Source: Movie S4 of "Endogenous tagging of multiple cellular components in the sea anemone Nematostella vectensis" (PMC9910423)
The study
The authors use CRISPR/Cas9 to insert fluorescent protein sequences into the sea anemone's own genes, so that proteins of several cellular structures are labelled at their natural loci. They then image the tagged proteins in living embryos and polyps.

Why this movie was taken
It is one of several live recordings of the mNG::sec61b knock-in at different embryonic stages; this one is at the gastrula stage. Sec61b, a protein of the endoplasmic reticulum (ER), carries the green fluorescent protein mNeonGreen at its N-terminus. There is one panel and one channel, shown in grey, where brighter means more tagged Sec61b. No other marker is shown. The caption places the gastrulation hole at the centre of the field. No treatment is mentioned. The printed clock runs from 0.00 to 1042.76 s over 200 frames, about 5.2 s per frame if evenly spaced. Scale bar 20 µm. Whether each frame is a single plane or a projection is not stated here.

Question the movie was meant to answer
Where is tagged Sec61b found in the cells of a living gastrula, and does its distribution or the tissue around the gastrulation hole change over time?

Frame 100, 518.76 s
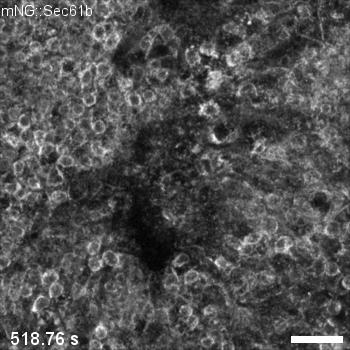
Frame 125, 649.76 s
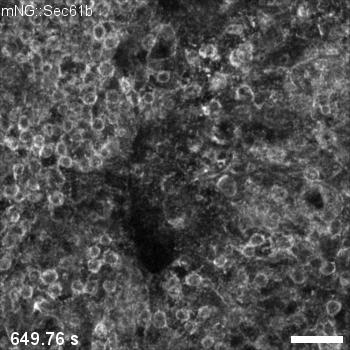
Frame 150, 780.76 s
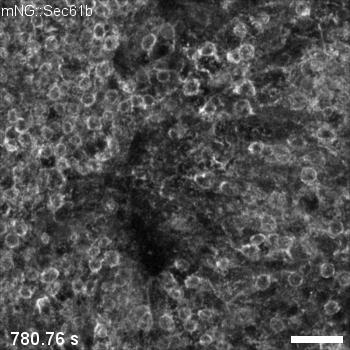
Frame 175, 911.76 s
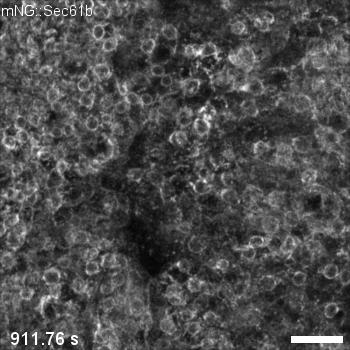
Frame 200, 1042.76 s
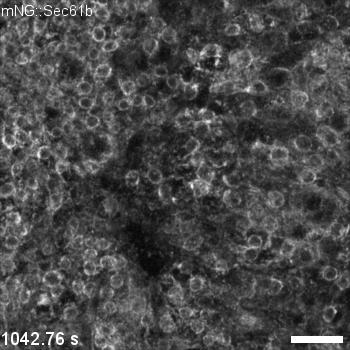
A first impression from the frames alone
A rim nucleus opens into an ER-free pocket that is later edged by nested ER arcs, a candidate layered ER envelope around a mitotic spindle. The frames show a closed nuclear ring up to about frame 97, a cup at frames 103-120, and an ER-free pocket from about frame 137. From about frames 165-182 the side of the pocket facing the hole seems to carry two or more roughly parallel curved ER lines, not one border. The notes record the pocket but not the nested arcs. Stacked ER membranes around the spindle are known from other dividing animal cells, and a vacuole or gap would more simply have a single border. Mitosis is an inference: about 8 minutes pass from opening to the end and no daughter nuclei appear, so slow or delayed mitosis, a vacuole, or overlap of neighbouring cells' ER all remain possible.

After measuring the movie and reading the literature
Two nuclei give way to ER-poor pockets
In one live sea anemone gastrula, two nuclei outlined by ER open and give way to growing ER-poor pockets, possibly as the cells enter division; the two ER lines beside one pocket are not shown to be a layered envelope and are more simply separate membranes being pushed together.

The first reader saw a rim nucleus open into an ER-free pocket later edged by nested ER arcs, and proposed a layered ER envelope around a spindle. The deciding tests (DNA and tubulin labels, z-stacks, electron microscopy) cannot be run on this movie.

The opening is seen in two cells. At the rim, a closed Sec61b ring lasts to about frame 99, becomes a cup at frames 104-127 and gives way to a dark pocket by about frame 140, whose dark area goes from zero at frame 137 to about 15 µm² at frame 149 and 20 at frame 197. A second cell, away from the rim, goes through the same steps earlier. The rim pocket is darker than all 46 interphase nuclei sampled; the second is darker than 44. Darkness by itself means little: dark regions rise from 19 to 33 over the movie, and only 2 of the last 33 clearly replace a nucleus.

The arcs are partly real, in one cell. Two lines are visible in raw frames, but over part of the border only. In the clearest sector the pair is in 14 of 17 profiles at frames 165-181 and 1 of 17 after frame 183; a patch at 60-80 degrees stays double, in 16 of 17. Multiple peaks were already present in 29 of 30 profiles before the pocket. The spacing falls from 3.5 to 2.0 µm as the old hole-side nuclear wall moves outward. Double borders are only slightly commoner here than around ordinary nuclei or random points, and the outer line before the pocket is within the random range. The simplest account is a pocket wall pushed toward a cell edge or neighbour. Stacked spindle membranes are known from electron microscopy of fly cells; lines microns apart that close up are poor evidence for them.

What the pocket is remains inference. I give mitotic entry 50%. The missing daughters do not show delay: in live Nematostella cleavage about 25 minutes separate nuclear deformation from daughter nuclei. But no division, pole or chromosome is seen, and a nucleus sliding out of plane with a gap sliding in stays a strong rival, since the plane is not stated. The other Sec61b movies cannot test it.

The paper's text, both figures and its supplement describe neither feature. ER clearance from dividing nuclei is known from flies, and nuclear opening in Nematostella from cleavage stages. What is left is a possible ordinary event in a less filmed tissue.

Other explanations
1. Layered spindle envelope: about 6%. For: two smooth parallel arcs in raw frames. Against: 1 cell; 2.0-3.5 µm apart with narrowing; doubling present before the pocket (29/30 profiles); single border over 20-60 degrees; only weakly above chance. Stacked layers around insect spindles are described by electron microscopy.
2. Nucleus slides out of plane and a gap, vacuole or capsule comes in: about 35%. For: nuclei come and go, 31 of 33 dark regions have no clear nuclear origin, pocket C first has two lobes, B persists 17 min, the imaging plane is not stated. Against: inner wall is continuous with the old nuclear wall; sequence in 2 cells.
3. Cell death or extrusion: about 10%. No fragments or shrinkage seen; not excluded.
4. Bleaching, lateral drift, splice: under 5%. Slow axial drift belongs to rival 2 and is not excluded.
Rival 1 is a sub-case of mitosis; the others concern the pocket.

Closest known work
Nearest: PMC4264334 (opened, passages). Live Nematostella cleavage with Lifeact, EB1 and nuclear markers; nuclear boundary deforms and disassembles, daughters return about 25 min later. Same animal and possibly same event; differs in stage and has no ER label.
PMC4331435 (opened, passages): fly embryo ER thickens around the spindle and at poles; multiple intensity peaks occur as perispindle flares in metaphase arrest. Same ER-poor centre with ER border; differs in clear poles.
PMC6003134 (opened, passages): fly S2 cells by electron microscopy, discontinuous irregular ER stacks, not a closed envelope; cites two-layer envelopes in fly embryos. Same idea as the proposed reading; differs in scale.
PMC10690056, PMC9671068: not opened, search entries only.
Left as new: at most, an endogenous ER record of 2 gastrula nuclei opening, if they are mitotic.

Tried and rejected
Polar unwraps showed no continuous shells. Peak counts against nuclei and random points gave only a weak excess. Tracing the outer line back before the pocket stayed inside the random range, so its pre-existence is suggestive only. Ring-closure score saturates in textured tissue and does not confirm the opening times, which rest on montages. Darkness alone as a sign of mitosis failed: 33 dark regions, 2 with clear nuclear origin. Local contrast shows no abrupt focus change but cannot exclude slow z-drift. Crescent at (218,130): no clear closed ring beforehand; not counted. Literature searches gave no report of layered ER around a cnidarian spindle; titles and abstracts only.

